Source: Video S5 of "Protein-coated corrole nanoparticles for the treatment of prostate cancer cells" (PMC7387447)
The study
The authors coat a fluorescent, light-absorbing gallium corrole, (2)Ga, with human serum albumin (HSA) to make nanoparticles, add them to cultured human prostate cancer cells (DU-145), and use live imaging to study uptake and cell responses, in the dark and after light excitation.

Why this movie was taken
It is the drug-free control for a light-excitation (phototoxicity) experiment on reactive oxygen species (ROS). Live DU-145 cells, without (2)Ga nanoparticles, are filmed in one greyscale fluorescence channel. The dye is most likely CellROX green, a ROS indicator that gets brighter when oxidised; in the paper's related experiments it was loaded at 10 µM for 30 min and washed, then imaged with a FITC filter and a ×20 objective on an IN Cell Analyzer 2000. Single panel; 16 frames; the printed clock runs from 00:00:00 to 00:15:00, read as 15 min at about 1 min per frame. No scale bar. Unsure: whether HSA alone was added, and the exact light exposure.

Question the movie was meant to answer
Does the ROS indicator signal change over time in cells without the corrole, and if so, when and where?

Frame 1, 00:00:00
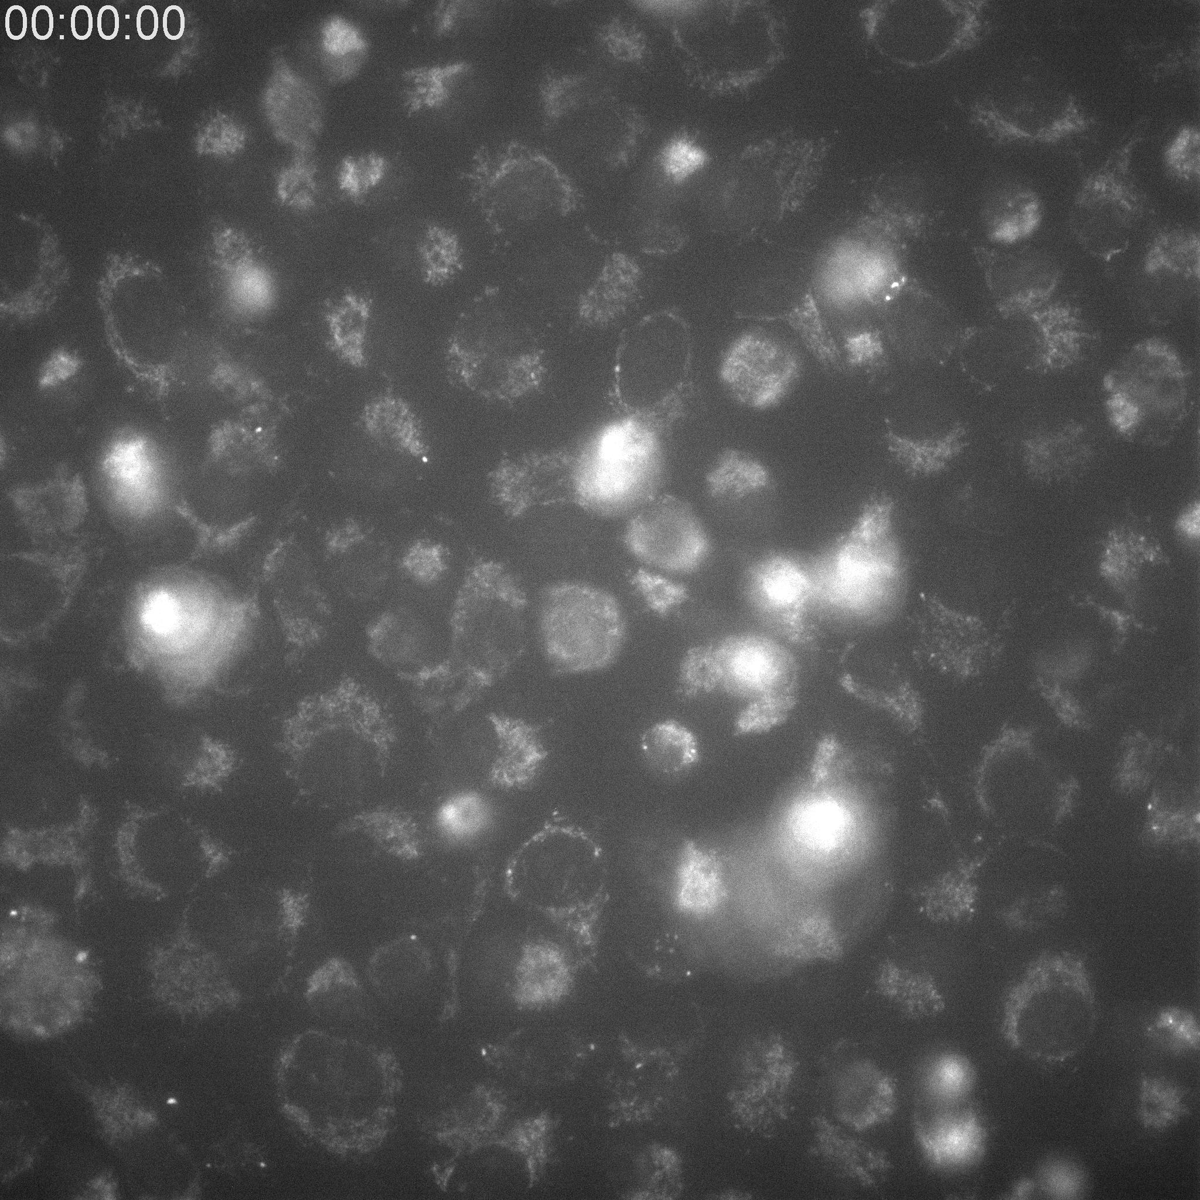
These DU-145 prostate cancer cells are at rest with respect to the drug, and the oxidised ROS indicator marks mainly their mitochondria. In most flat, adherent cells the signal forms granular or thread-like networks that cap or ring a dark nucleus, as expected of mitochondria packed around it. Respiring mitochondria leak electrons to oxygen, making superoxide and then peroxide, which antioxidant enzymes and glutathione normally keep low. If the dye is CellROX green, its oxidised form is known to fluoresce when bound to DNA, so mitochondrial DNA would be its nearest target and the dark nuclei suggest that little oxidised dye has collected there.

The population is uneven. Scattered rounded cells are far brighter and more diffuse, some with a saturated core. They may be stressed, dying or dividing, but they also sit above focus and pack more dye into a thicker body, so brightness alone does not prove higher ROS. A few cells carry sharp bright puncta, possibly lysosomes or dye aggregates.

Without the corrole photosensitiser, the test is whether the cells' own metabolism, or excitation light acting on endogenous flavins and porphyrins or on the dye itself, raises the signal. Nuclear brightening would be a telling change. One frame gives only this baseline, not a rate.

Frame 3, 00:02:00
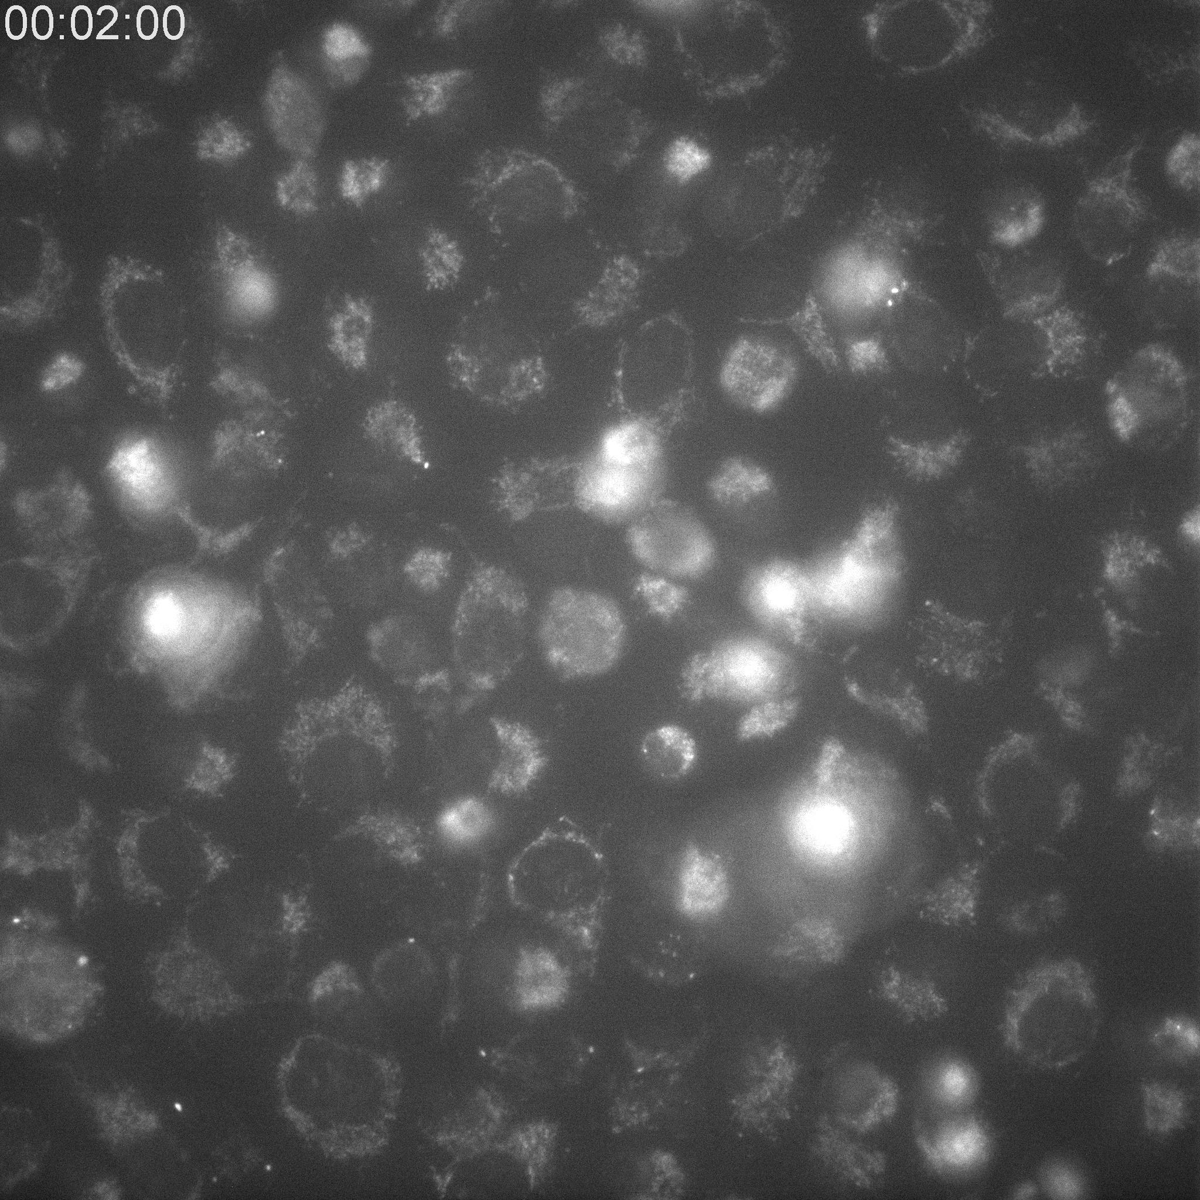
The adherent cells keep their oxidised-dye signal essentially steady over these two minutes. The same perinuclear mitochondrial networks persist in cell after cell, with no clear brightening, and the nuclei of flat cells stay dark. Resting production of ROS therefore seems to be balanced by antioxidant defences, or any extra oxidation is too small to see by eye. Because the dye's oxidation is not readily reversed, the steady signal suggests little new oxidation, though bleaching could offset a slow gain.

The visible changes are confined to the loosely attached, rounded cells. The large diffuse glow beside the brightest cell fades on one side of it while the opposite side brightens, probably because a floating, out-of-focus cell or cell remnant is carried across by the medium. A bright cell at the centre of the field begins to resolve into two lobes as a cleft opens between them; the upper lobe still holds the most intense spot, and the lower one is broad and nearly as bright. A rounded body tilting, or two overlapping cells shifting, explains this better than division or a ROS burst, since neighbouring cells do not change with it.

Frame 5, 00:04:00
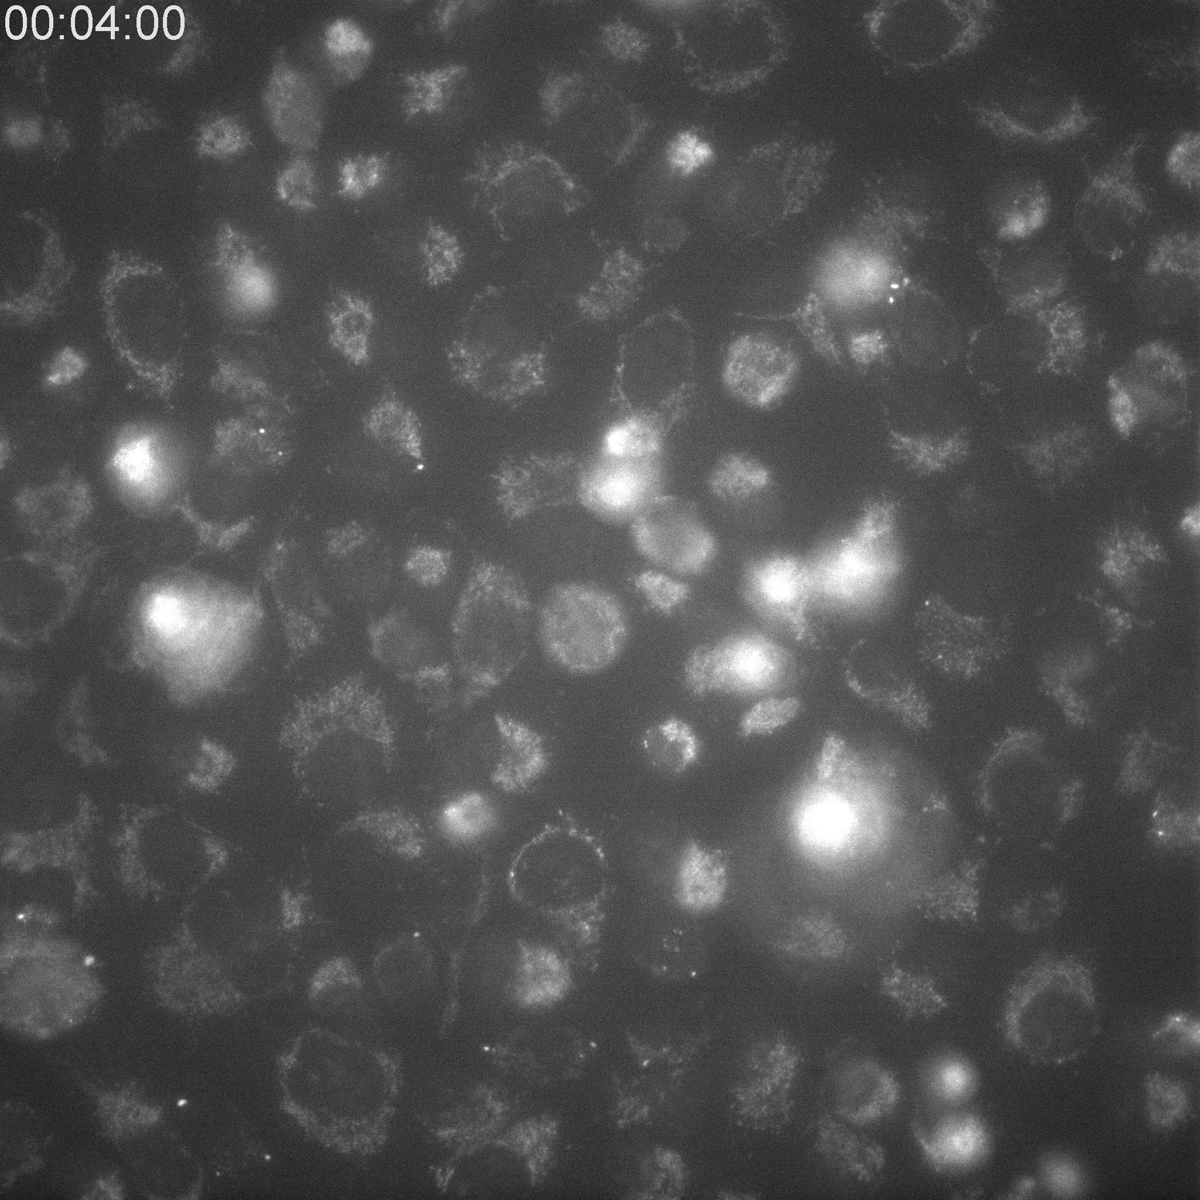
The adherent DU-145 cells still hold their oxidised-dye signal nearly flat four minutes in. The perinuclear mitochondrial networks keep their brightness and the nuclei stay dark, so there is still no sign that light alone, without the corrole, drives a population-wide ROS rise.

Organelles shift slightly inside individual cells. A small rounded cell near the brightest one has carried its signal as a crescent along one side since the start, and the crescent keeps its place while its bright spots rearrange. Puncta beside a bright rounded cell also change their spacing a little. Motor-driven transport along microtubules could do this, as could rolling of the rounded cell. Both would move oxidised dye without making more.

The rounded cells change most. In the large bright cell on the opposite side of the field, the saturated core shrinks while the surrounding body brightens, and the cleft between the two lobes of the central cell deepens. Loosely attached cells shifting over one another, or changing focus, are the likeliest cause. Dye leaking from a compartment into the cytoplasm is possible in the first cell, but no neighbour shows it, which argues against a shared oxidative response.

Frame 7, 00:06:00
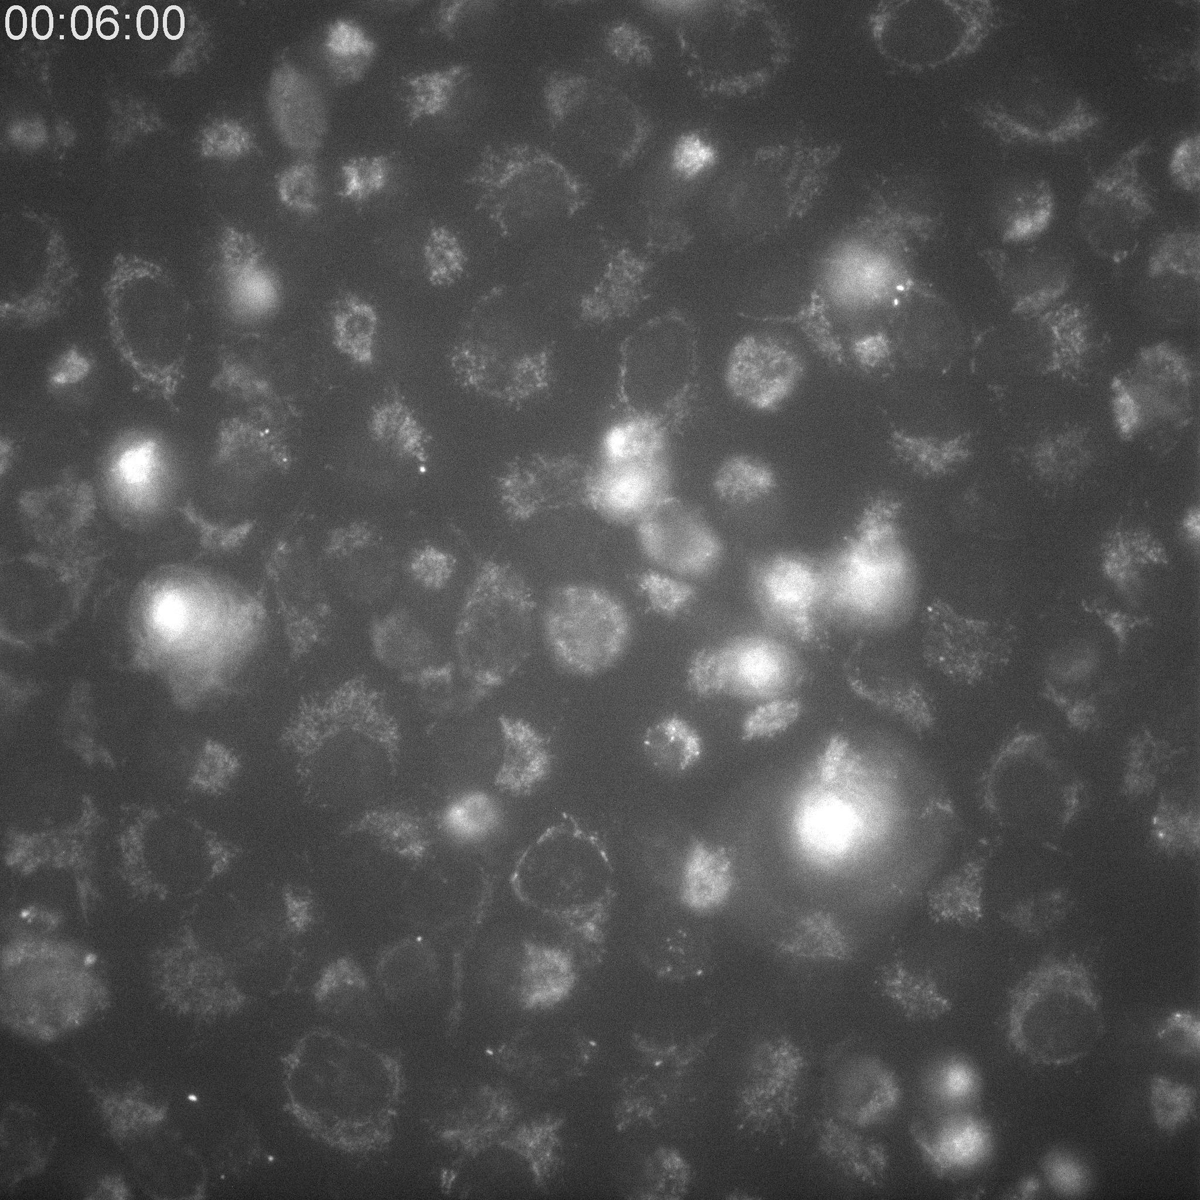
The attached DU-145 cells remain in oxidative balance six minutes in. Their perinuclear mitochondrial networks keep about the same brightness and flat-cell nuclei stay dark, so the drug-free cells still show no shared rise in oxidised dye.

Some rounded cells in the central cluster change the other way. Both cells of the bright pair lose much of their near-saturated area: the left-hand one gives up most of its compact core, and its partner shifts and rounds. The two-lobed cell also loses near-saturated area, although its upper lobe keeps a small, compact bright spot. Oxidised dye is not readily reduced again, so this is probably not a fall in ROS. Tilting or moving out of focus fits best; local bleaching or dye redistribution is possible, but the flat neighbours do not dim alongside.

In the large bright cell described last time, the compact core is still distinct, now as a rounder spot. That weakens the idea of dye leaking into its cytoplasm and favours movement or focus. Puncta in the small rounded cell keep rearranging without an overall gain in signal.

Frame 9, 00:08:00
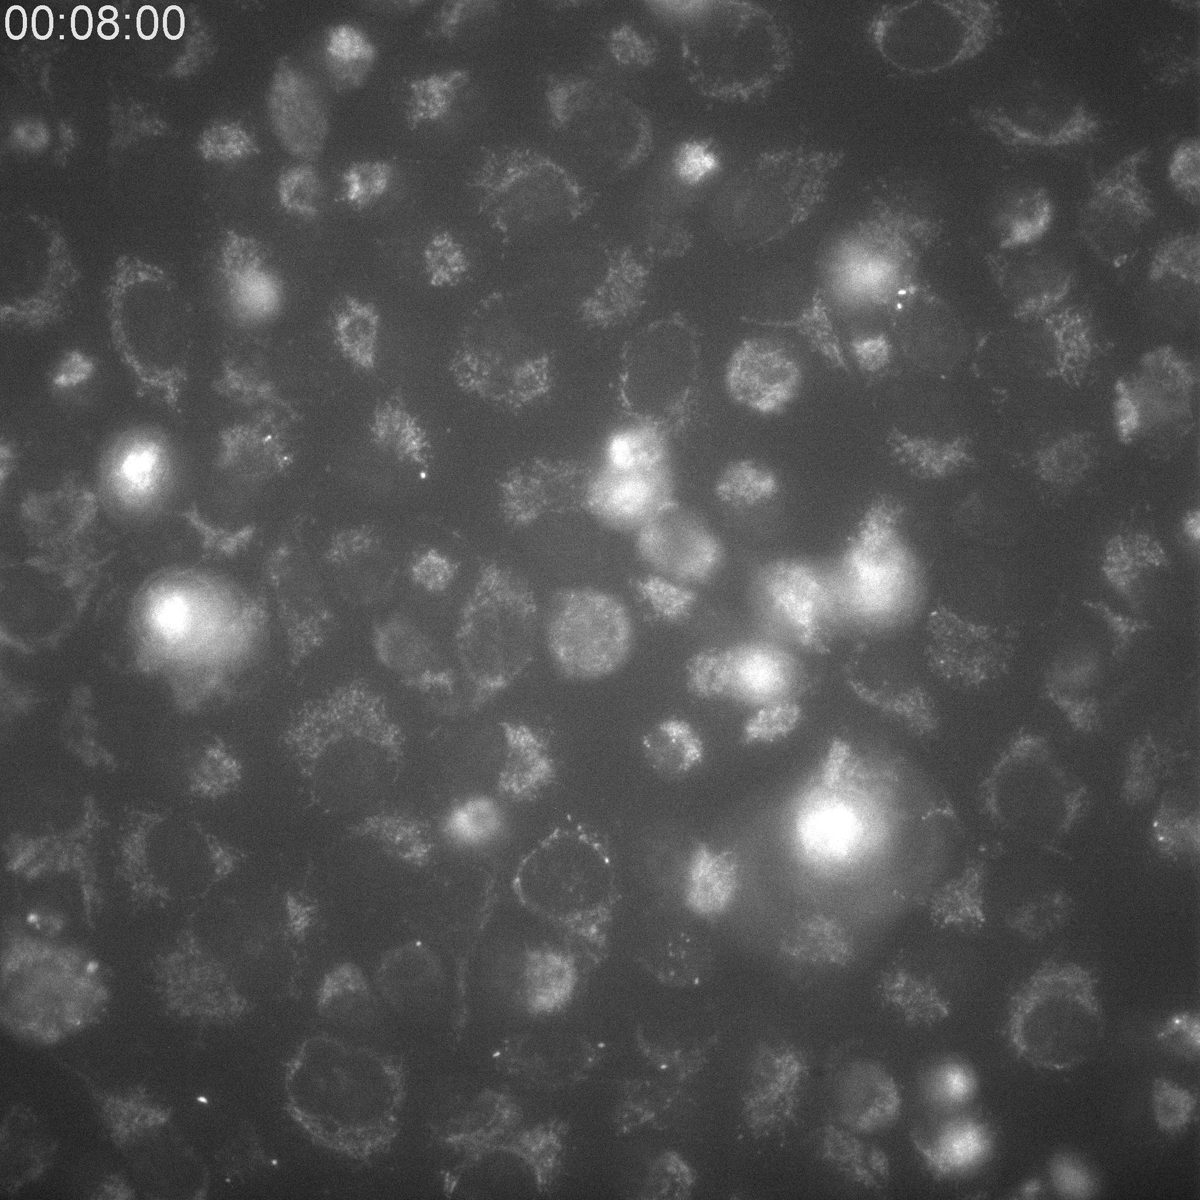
The attached DU-145 cells show no new oxidative response by eight minutes: their perinuclear mitochondrial networks hold roughly the same brightness, and flat-cell nuclei remain dark. Endogenous chromophores under this light have therefore not driven a visible, shared ROS rise, although bleaching could still hide a slow one.

In the bright central pair, the left-hand cell loses its compact glow stepwise, and a granular, mitochondria-like texture becomes visible in its place. An overlying rounded body shifting, or the cell settling into focus, explains this better than loss of oxidised dye. The lower lobe of the two-lobed cell also flattens into a broader band while the upper keeps a small bright spot, which suggests continued shape change.

Around one flat cell's nucleus, the thread-like mitochondrial ring looks more broken and beaded, with a bright punctum on its edge. Mitochondrial movement or slight defocus could do this; fragmentation is possible, but neighbouring networks do not follow, so a general stress response is unlikely.

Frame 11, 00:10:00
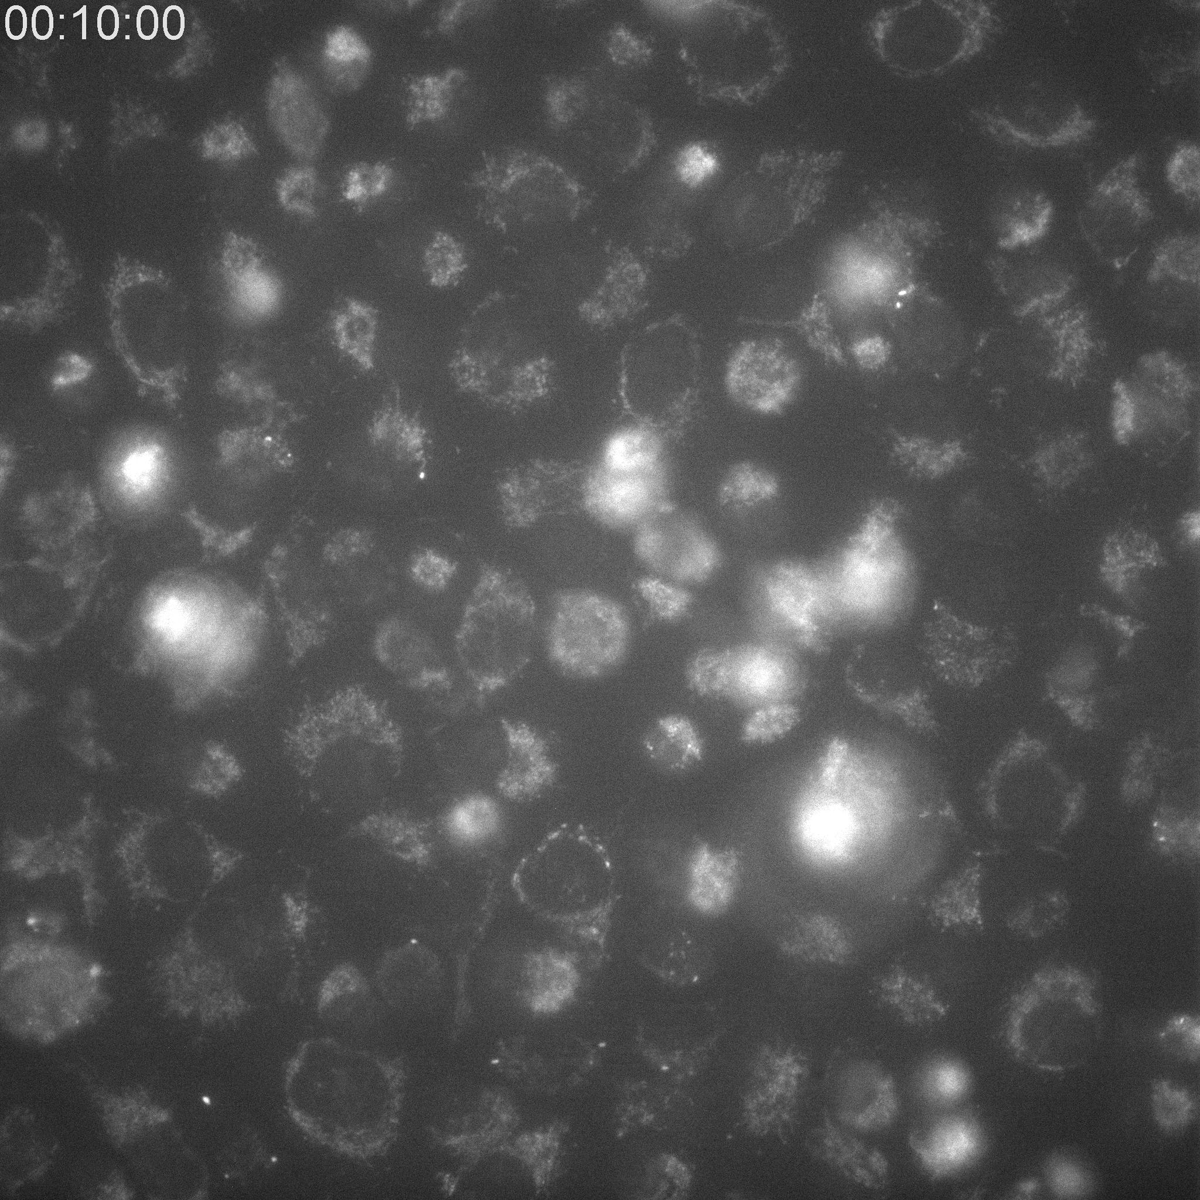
The attached DU-145 cells still show no shared oxidative response at ten minutes. Their perinuclear mitochondria keep about the same signal and flat-cell nuclei stay dark, so any ROS made under this light without the corrole is either contained by antioxidant defences or too small to see, perhaps masked by bleaching.

In the flat cell with the beaded ring, separate bright puncta still line the nuclear edge and look crisp along its upper arc. This weakens my earlier suggestion of defocus. Short or swollen mitochondria are possible, as are lysosomes close to the nucleus, but the change remains confined to this cell.

The brightest cell keeps its saturated core while the surrounding glow draws in and shifts to the side away from that core. A loosely held, out-of-focus cell or remnant drifting above it explains this better than new dye oxidation. In the two-lobed cell, the upper lobe's compact spot broadens, consistent with further tilting or shape change. Puncta in the small rounded cell keep rearranging without a clear overall gain.

